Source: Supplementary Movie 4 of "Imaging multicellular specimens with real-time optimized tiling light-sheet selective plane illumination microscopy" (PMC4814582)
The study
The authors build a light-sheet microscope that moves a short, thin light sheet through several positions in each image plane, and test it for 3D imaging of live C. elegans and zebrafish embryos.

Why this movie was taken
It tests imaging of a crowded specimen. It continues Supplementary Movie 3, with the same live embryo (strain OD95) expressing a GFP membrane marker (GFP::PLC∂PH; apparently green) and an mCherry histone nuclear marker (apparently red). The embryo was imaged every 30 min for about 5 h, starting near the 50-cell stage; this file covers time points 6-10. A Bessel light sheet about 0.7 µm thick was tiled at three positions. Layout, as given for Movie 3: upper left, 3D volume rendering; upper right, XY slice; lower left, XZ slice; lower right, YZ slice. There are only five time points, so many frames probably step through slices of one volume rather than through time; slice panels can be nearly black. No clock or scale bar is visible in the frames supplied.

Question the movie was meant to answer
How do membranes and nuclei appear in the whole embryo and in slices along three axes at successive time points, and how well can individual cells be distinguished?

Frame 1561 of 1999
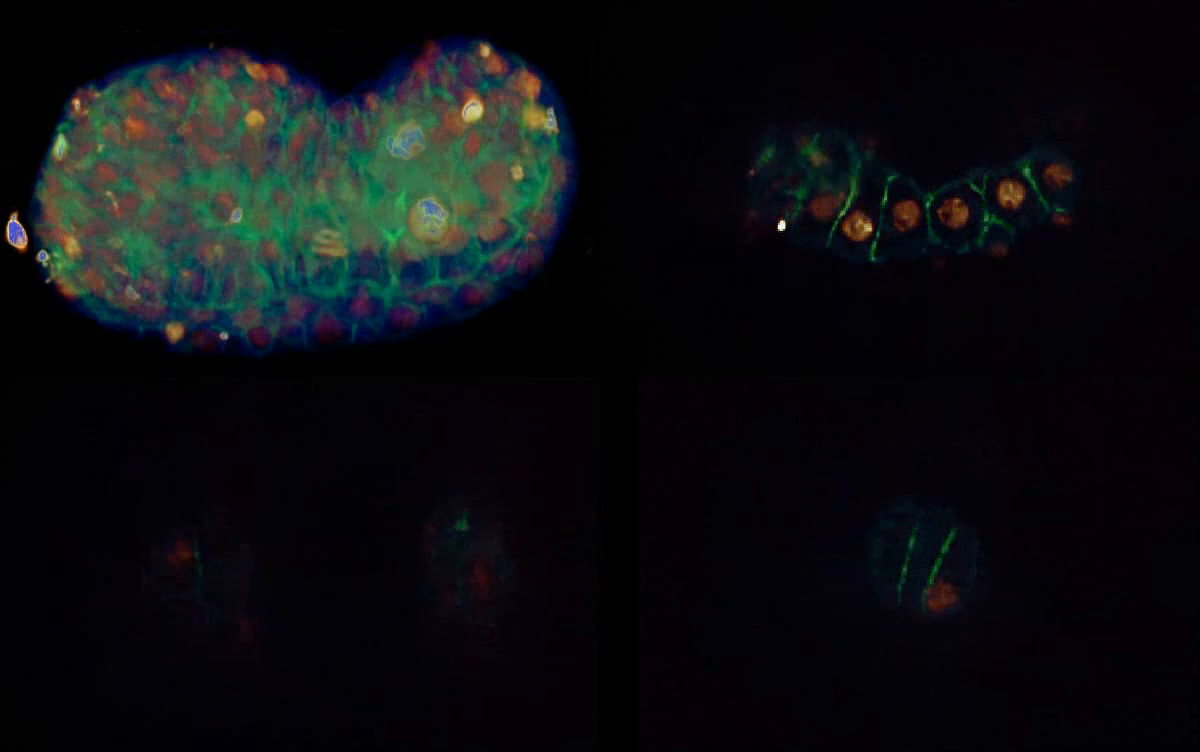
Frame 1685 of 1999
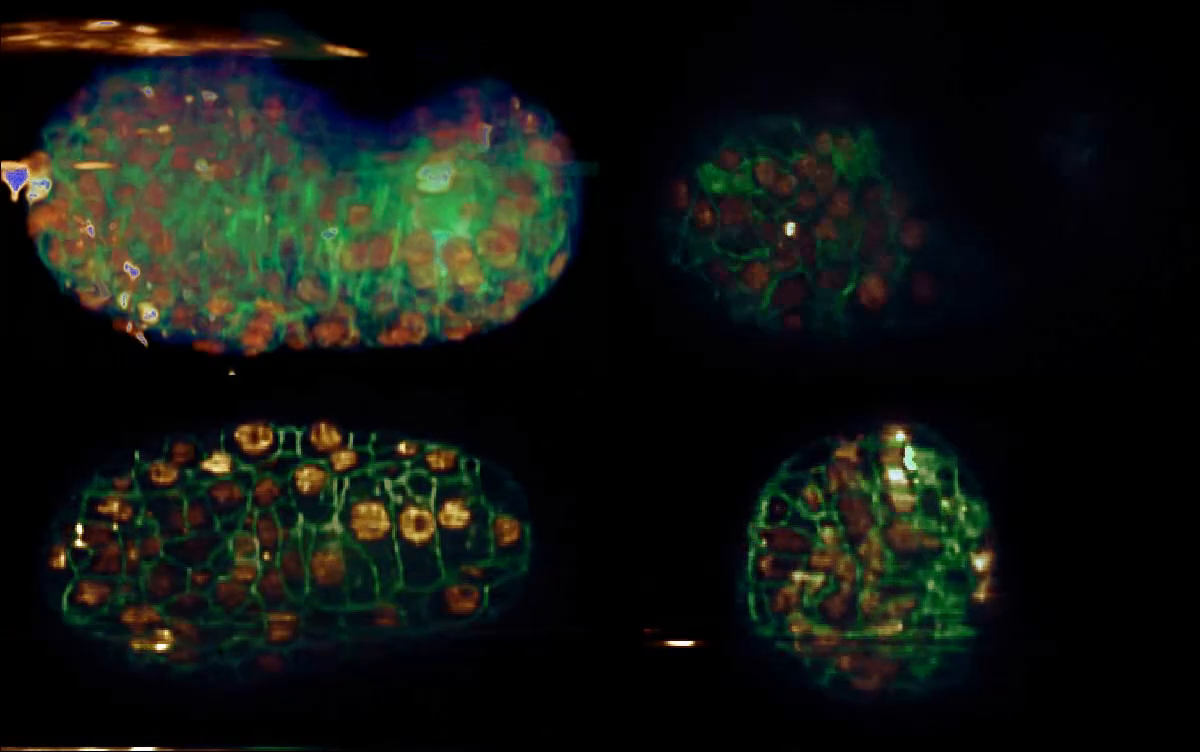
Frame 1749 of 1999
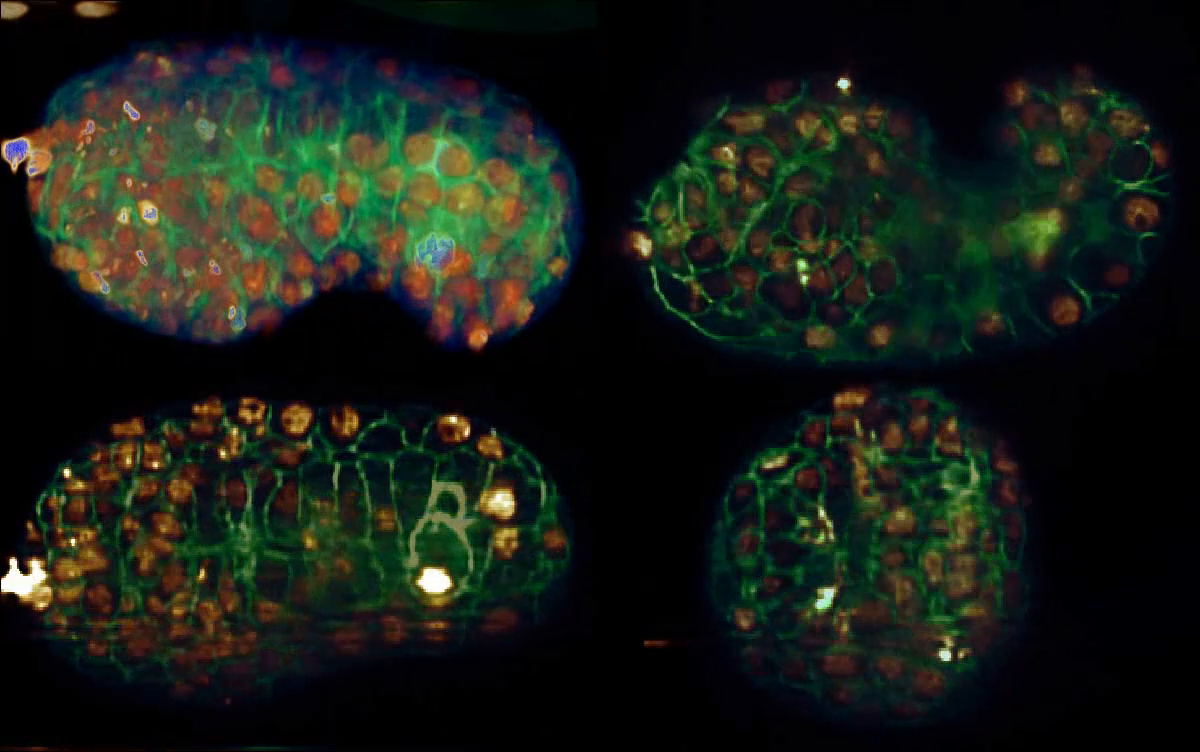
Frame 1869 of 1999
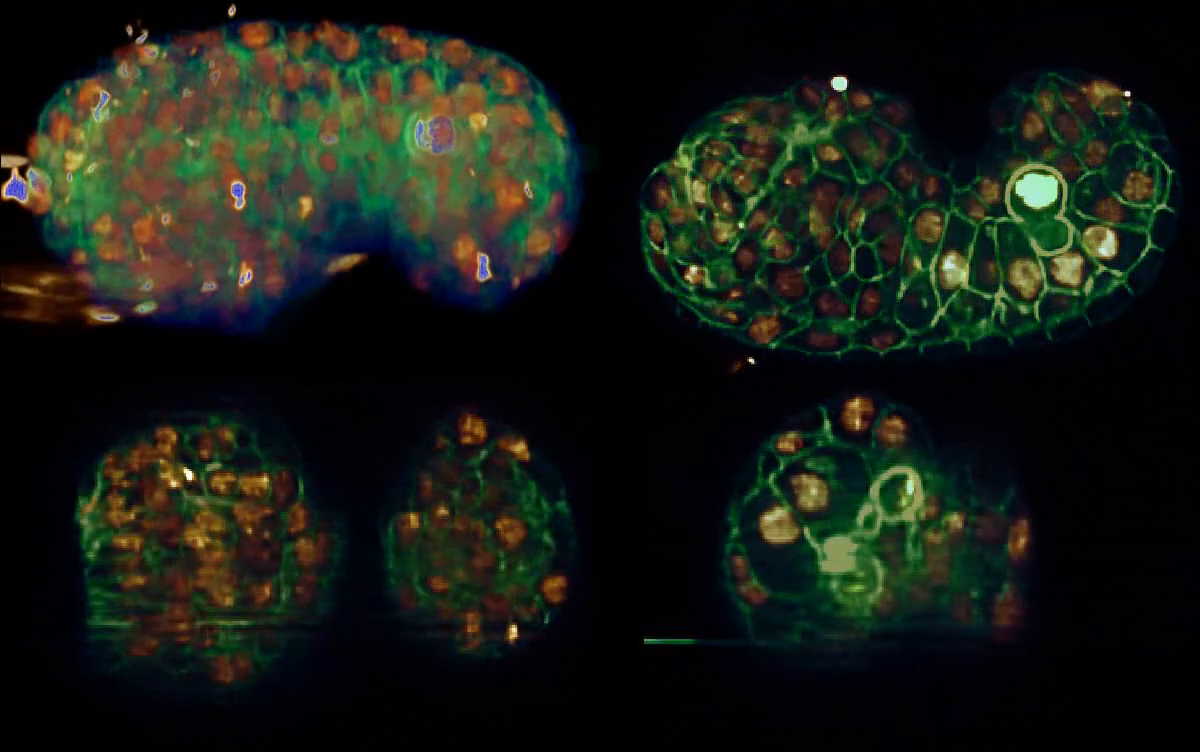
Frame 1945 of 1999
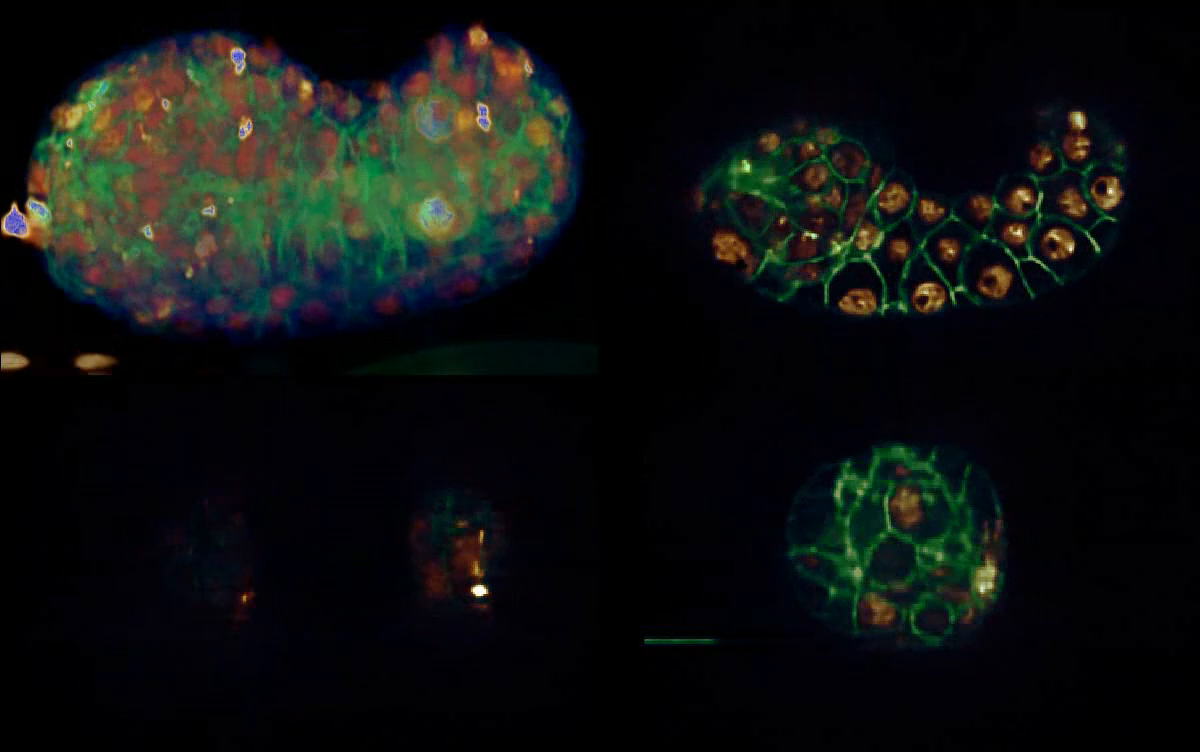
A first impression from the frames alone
Left-right pair of bright chromatin bodies that seem to condense together in about 30 min. Seen: at time point 10, YZ at frame 1768 cuts two saturated histone bodies at the ventral edge, about equally far above and below the embryo's midline. XZ at frame 1939 shows a matching pair on the head face beside the cleft, and XY cuts a bright body there at 1768 and again many planes later at 1869-1882. At time point 9 a less saturated, rounder pair occupies a similar place with similar spacing (XZ 1540; two bright nuclei beside the cleft in the rendering at 1426). The notes treat head bodies as scattered corpses or polar bodies; mirror symmetry is hard to get from either debris or polar bodies. Known: C. elegans left-right homologues often share fates and timing, including death. Inference: two homologous cells are dying or dividing almost synchronously. That they are the same two cells at both time points is not shown.

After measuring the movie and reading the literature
Paired bright nuclei, probably known dying cells
In one folding worm embryo, two compact bright nuclei sit on the left and right of the belly side of the head, and they are probably a pair of naturally dying cells of a kind already well studied, although no test for death was possible here.

During ventral enclosure a worm embryo loses certain cells to programmed death, several of them on its belly surface. I asked whether two bright histone bodies beside the ventral cleft are a real left-right pair, and what they are.

What could not be tested comes first. There is one embryo, sampled every 30 min, with no lineage, death or engulfment marker, and no other opened movie covers the stage in the frames viewed. Cause, identity and synchrony are therefore inference.

The bodies are real. After rebuilding the slice panels as volumes, both bodies appear in 3 of 3 views at time points 9 and 10, that is, in 2 of the movie's 5 time points. Their spacing is similar, 90 px and then 91-100 px in XZ and YZ, or about 8-9 um. They are centred on the midline at time point 10 but about 20 px off it at time point 9, so good mirror symmetry holds in 1 of 2. Both pairs lie 1-2 um inside the thresholded surface, which argues against shell debris.

Their form differs: hollow or C-shaped shells at time point 9, solid and more saturated bodies at time point 10. That resembles chromatin condensing. However, volume above threshold rose in both (667 to 912, 268 to 1314 voxels), so shrinkage is not shown; saturation makes total histone unmeasurable. At time point 8 only 1 of 2 sites has a compact body, which speaks against synchrony.

Symmetry is weak evidence: chance gives a mirror pair in 14-17% of draws. The pair also shifts about 25 px sideways between time points while a third body does not, so a simple roll does not explain the offset. Mitosis is less likely: the bodies are not flat like the one comparison plate, and a brief division should not mark one site twice 30 min apart. It is not excluded.

An ordinary candidate exists. C1, C2 and C3 die on the ventral surface at about 320-330 min; C1 and C2 are engulfed by the homologues ABplaapppa and ABpraapppa, and wild-type phagosomes last 40-60 min with condensed mCherry-histone. The pair plus a third posterior body that brightens fits this trio. I put death at about 65-70% and C1/C2 at about 40%.

The source paper does not report the pair in the text searched or in Fig. 1. The pair is confirmed; joint condensation within 30 min is not. The phenomenon is known and interest is low.

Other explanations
1. Mitosis of a homologous pair, about 15%. For: homologues often divide together (established knowledge); hollow shells could be prophase or prometaphase; the upper time point 10 body is two-lobed in XZ. Against: the one metaphase-like plate used as a comparison in the time point 9 stack is flat (59x32x11 px), whereas the bodies are prolate, 33x14x13 and 42x15x14 px. Comparison n = 1 plate, from a larger cell; axial blur and saturation add length. Bright at nearly the same site 30 min apart does not fit one brief mitosis, but different cells at the two times are not excluded.

2. Unrelated corpses paired by chance, about 12%. For: 10 (time point 9) and 19 (time point 10) bright head ventral-face bodies; a jitter null with a post-hoc midline gives at least one pair in 14% and 17% of draws; time point 10 also yields 2 other loose mirror pairs and time point 8 yields 2. Against: recurrence at nearly the same x, y and spacing.

3. Debris, polar bodies or shell-bound material, about 3%. Against: 1-2 um under the thresholded surface, and shell-shaped with a dark centre at time point 9.

4. Display saturation or motion alone, about 2%. Time point 10 has stripes and drifting debris, which may exaggerate brightness and z length, but the pair is in all three panels.

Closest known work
Nearest: PMC6107108 (PLoS Genet 2018, opened). Same: names C1 (engulfed by ABplaapppa), C2 (ABpraapppa) and C3 (ABplaapppp), dying on the ventral surface shortly after ventral enclosure begins. Differs: engulfment markers, frequent time-lapse, focus on RAB-35. PMC8769646 (eLife 2022, opened). Same: ventral C1-C3 at ~330 min, 40-60 min phagosome lifespan, condensed mCherry histone in a corpse. Differs: LGG and engulfment markers. PMC3591282 (opened): shed, condensed apoptotic cells, but in ced-3 mutants. PMC12131072 (opened): NSM sister cells, a bilateral pair of deaths in the pharynx. PMC2267821 and PMC5355925 were unavailable. Left as new: only that a maternal-promoter histone/membrane strain shows such a pair incidentally, in one embryo; no new biology.

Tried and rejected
Symmetry as decisive evidence: rejected, 14-17% by chance per time point. Whole-embryo roll to explain the off-midline time point 9 pair: not supported, the third body does not shift with the pair. Shrinkage: not shown, thresholded volume rises. Total histone: not measurable, display saturates. Pair at time point 8: not confirmed, 1 of 2 sites. Caspase-independent shedding: set aside, as reported in ced-3 mutants. Handedness of the third body: undetermined.

